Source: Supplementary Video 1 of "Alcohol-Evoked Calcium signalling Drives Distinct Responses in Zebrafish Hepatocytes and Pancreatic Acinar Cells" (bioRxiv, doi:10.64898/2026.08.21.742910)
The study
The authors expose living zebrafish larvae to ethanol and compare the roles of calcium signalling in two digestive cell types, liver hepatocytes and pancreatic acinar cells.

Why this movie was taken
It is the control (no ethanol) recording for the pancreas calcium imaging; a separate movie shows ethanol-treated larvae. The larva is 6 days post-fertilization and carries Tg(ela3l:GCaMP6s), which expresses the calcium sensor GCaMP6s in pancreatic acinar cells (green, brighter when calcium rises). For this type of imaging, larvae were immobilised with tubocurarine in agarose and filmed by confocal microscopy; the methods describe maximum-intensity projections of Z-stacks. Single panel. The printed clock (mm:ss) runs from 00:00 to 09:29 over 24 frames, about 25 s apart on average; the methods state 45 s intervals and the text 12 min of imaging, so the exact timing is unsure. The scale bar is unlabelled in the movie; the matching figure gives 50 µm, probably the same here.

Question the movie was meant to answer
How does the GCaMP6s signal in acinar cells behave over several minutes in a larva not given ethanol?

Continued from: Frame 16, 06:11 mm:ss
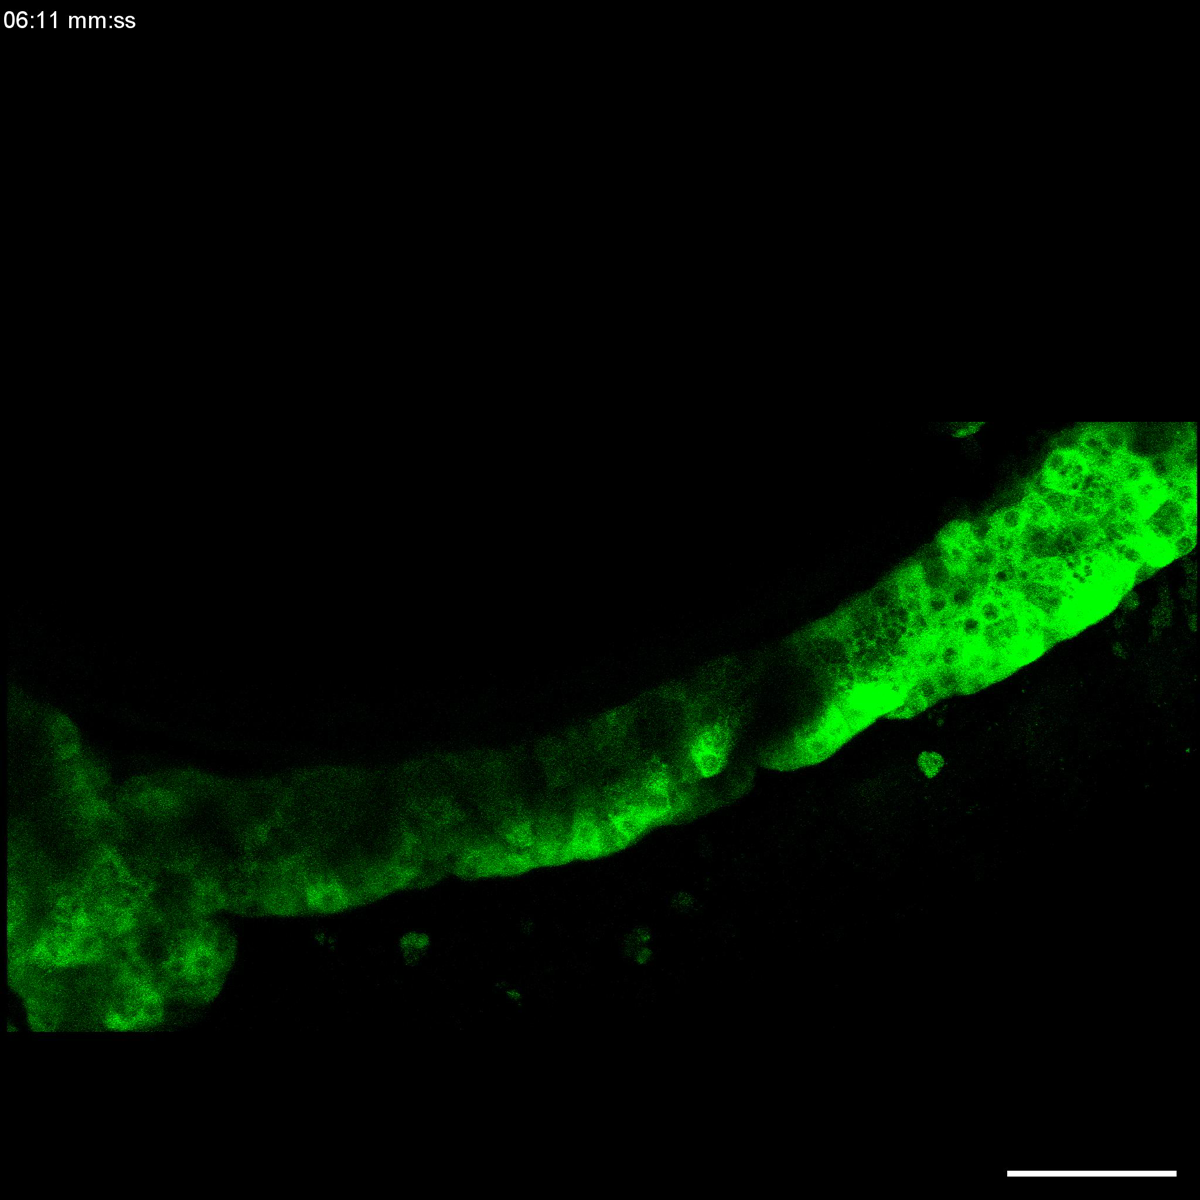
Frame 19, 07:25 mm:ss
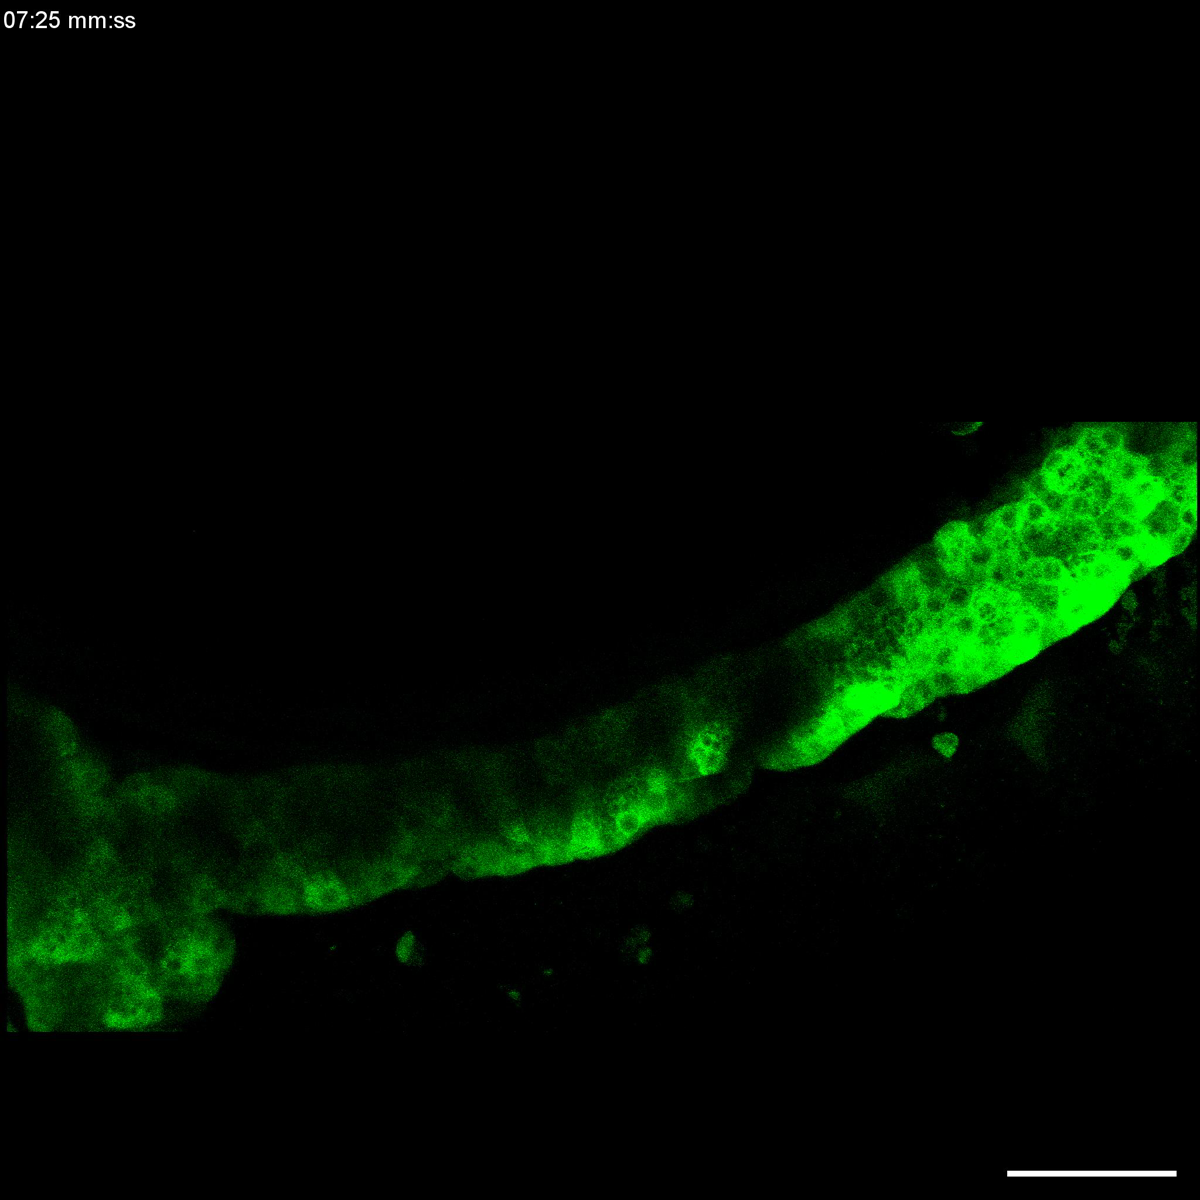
The acinar cells show no calcium flare past seven minutes: no whole cell brightens and recovers, and the tail remains bright beside a dim body. The body's inner half loses about a fifth more of its signal, against about 5% at its outer margin.

Their internal structure keeps changing. The bright cell beside the dark band now holds several small sensor-free spaces, a mid-body cell gains a clear rim around a probable nucleus, and a rosette of spaces sharpens in the tail as the honeycomb blurs further. Fading on one side together with new detail elsewhere is still best explained by slow depth drift.

The isolated cell below the tail moves about 7 µm tailward and closer to the gland, more than half of it in one step, and becomes wedge-shaped. The nearby gland shifts about 1 µm the other way, so the cell is almost certainly crawling. At roughly 3–6 µm/min, given the uncertain timing, it is near the averages reported for neutrophils (about 4) and macrophages (about 2.4) on the heart of uninjured zebrafish larvae (PMC7604347), though its identity remains a guess. The cell below the body narrows and shifts about 3 µm headward.

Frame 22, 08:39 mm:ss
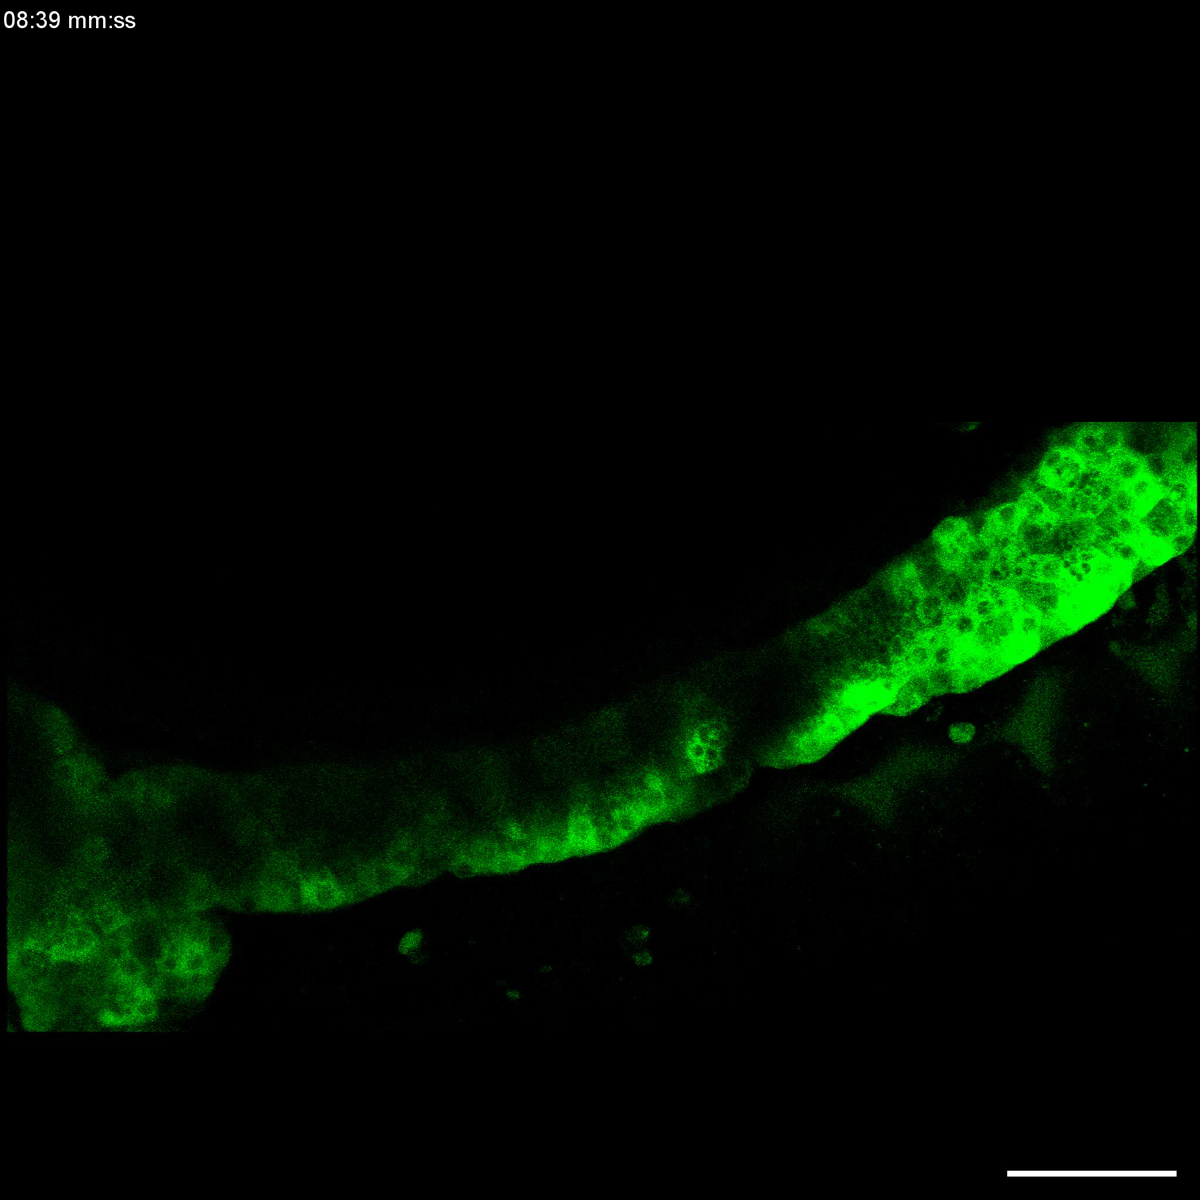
The acinar cells show no calcium flare past eight minutes. No whole cell brightens and recovers, and no wave crosses the gland, so the control still looks like resting tissue at this sampling. At 08:15 the body jerks about 2 µm headward and partly springs back by the next frame, while the tail hardly moves. Such a local twitch is mechanical, perhaps gut motion, and the brief brightness changes at cell edges that go with it are not calcium signals.

The bright cell beside the dark band still holds a few sensor-free spaces, roughly 2–3 µm wide if the bar is 50 µm, in a changing arrangement. Zymogen granules or vacuoles would both fit, and merging cannot be told from a new optical level. Its mid-body neighbour loses most of the clear rim around its probable nucleus. Outside the tail, broad, faint angular patches become more distinct, at least one newly obvious. They may be autofluorescent pigment or connective-tissue cells, and their brightening while the body's inner half dims again supports slow depth drift over bleaching alone.

The isolated cell below the tail continues tailward and toward the gland, about 2 µm per frame and 6 µm in all, rounding from its wedge shape. The gland itself shifts only about 1 µm, mostly headward, which strengthens the case for active crawling.

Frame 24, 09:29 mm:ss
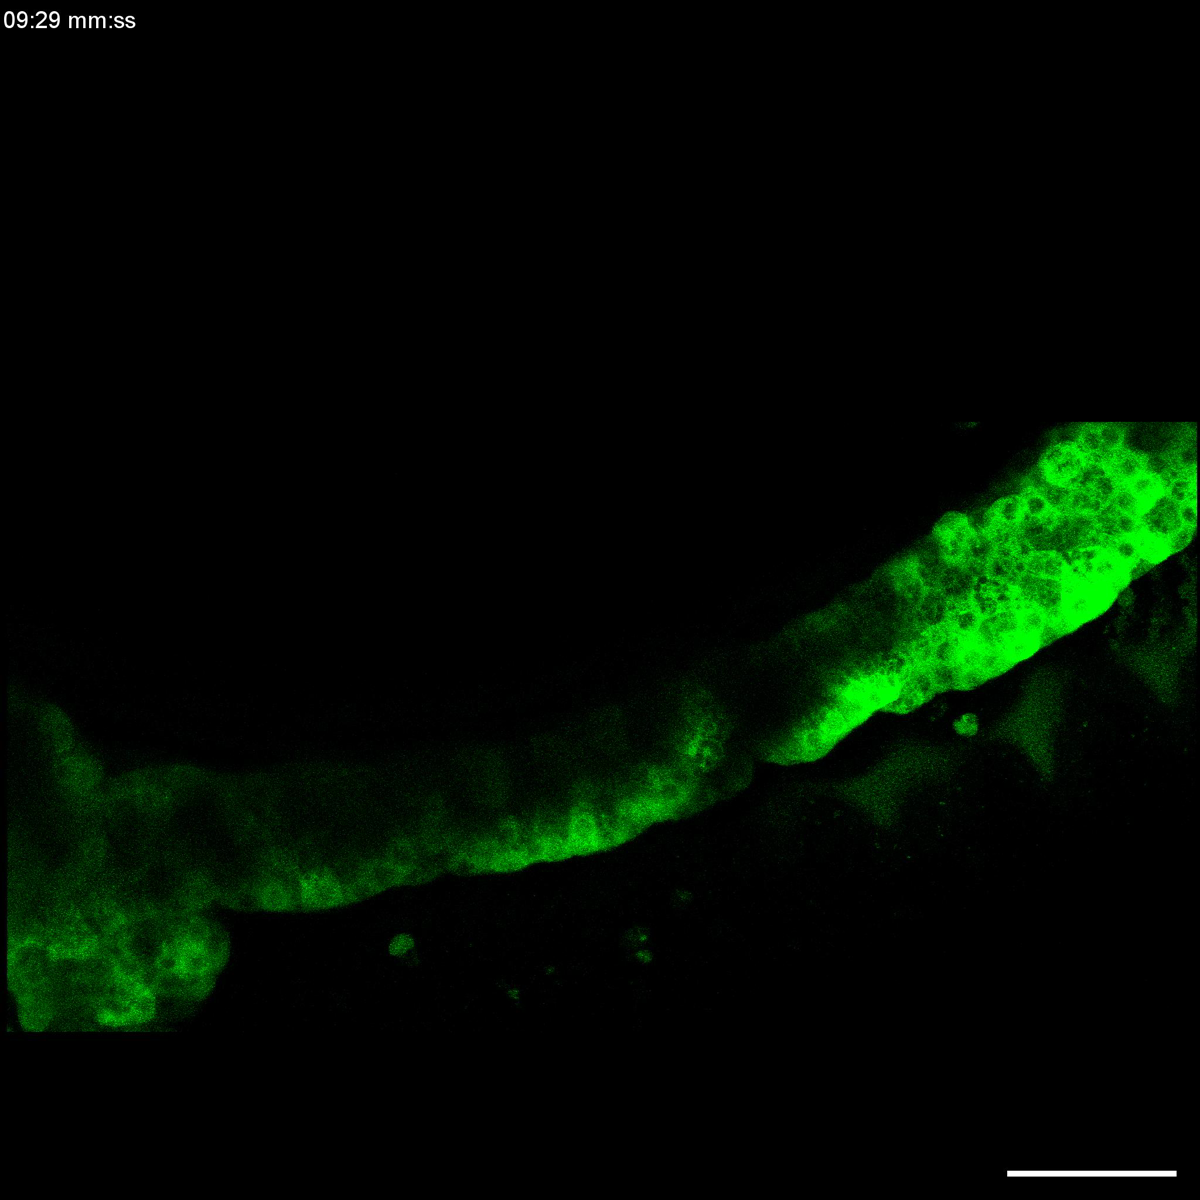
The acinar cells end the recording without having flared: no whole cell brightens and recovers, no wave crosses the gland, and the tail remains much brighter than the body. Over nine and a half minutes without ethanol, the tissue shows no sustained or gland-wide rise, giving the baseline for the treated larvae, though brief spikes and rises in saturated tail cells could still be missed. The baseline itself has sunk: the body now has about half its starting signal, and its inner half only about a quarter.

The bright cell beside the dark band dims over two frames as its few large sensor-free spaces give way to finer ones. A calcium fall alone would not change this texture, so a new optical level is likelier. The finer spaces fit zymogen granules more easily than the larger ones do, though vacuoles may be present too. A tail rosette also blurs while another cluster sharpens nearby.

The isolated cell below the tail moves about 3 µm, toward the gland and tailward, and becomes notched, but the gland shifts about 1 µm in a similar direction, so only part is crawling. The cell below the body rounds and moves about 3 µm headward while its neighbours barely move, suggesting it too is motile.

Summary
The exocrine pancreas's acinar cells make digestive enzymes and store them in apical zymogen granules. In acinar cells generally, stimulation releases calcium from the ER and triggers granule exocytosis, then pumps restore resting calcium. GCaMP6s reports that calcium here. From 00:00 to 09:29, no acinar cell visibly flared and recovered, and no wave crossed the gland. Tail cells stayed much brighter than body cells throughout.

The baseline did sink. The body lost about half its signal and the tail about a quarter, unevenly: the body's inner half, toward the probable gut wall, lost roughly three quarters, its outer margin about a quarter. These slow changes fit depth drift better than signalling. One mid-body cell faded to a remnant by 02:28, nuclei and sensor-free spaces came and went, a tail honeycomb was crisp at 04:57 and lost by 07:25, and angular cells outside the gland grew brighter, clear by 07:25. Meanwhile the gland shifted about 6 µm headward and toward the gut. Bleaching or a small calcium decline may contribute, but neither alone explains fading on one side with brightening elsewhere. At least two isolated cells outside the gland moved independently, probably by crawling.

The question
Partly answered. Without ethanol, the acinar GCaMP6s signal stays without visible transients: no whole-cell flare, propagating wave or sustained gland-wide rise appears in any of the 24 frames, as comparing 00:00, 02:28, 04:57, 07:25 and 09:29 shows. In the ethanol movie, by contrast, single acinar cells flare and fade asynchronously, and such changes remain evident even if only every second frame, 30 s apart, is used; activity like that should have been caught here. This quiet is not a foregone conclusion: in mouse pancreas slices about half the acinar cells oscillate without stimulation (PMC9165796), though slicing may itself matter. The movie cannot exclude spikes shorter than the sampling gap, rises in saturated tail cells, or small calcium shifts hidden by drift. It is one larva and gives no absolute calcium level, so it supports a quiet baseline but cannot by itself show an ethanol effect.

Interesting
First, tail cells stay brighter than body cells. This could mean higher resting calcium, more sensor or better optical access. The difference is certain, its cause unknown. A calcium-insensitive fluorophore expressed from the same promoter would separate calcium from the other two, and would also show how much of the body's fading is optical.

Second, the cell below the tail travels about 28 µm toward and along the gland while changing shape, about 3 µm/min by the printed clock or 1.6 if frames are 45 s apart; the cell below the body also moves. I am fairly confident they crawl, but only guess that they are phagocytes carrying acinar material or autofluorescence. Macrophage and neutrophil reporters, and imaging larvae without GCaMP, would test this.

Third, sensor-free spaces differ in size, from fine speckles to about 3 µm if the bar is 50 µm. Similar honeycombs appear in the ethanol larva, so they are not peculiar to either condition. They may be granules, vacuoles or both; I have low confidence in which, and their changes probably reflect depth. Granule and lysosome markers with drift-corrected stacks, or electron microscopy, would identify them.

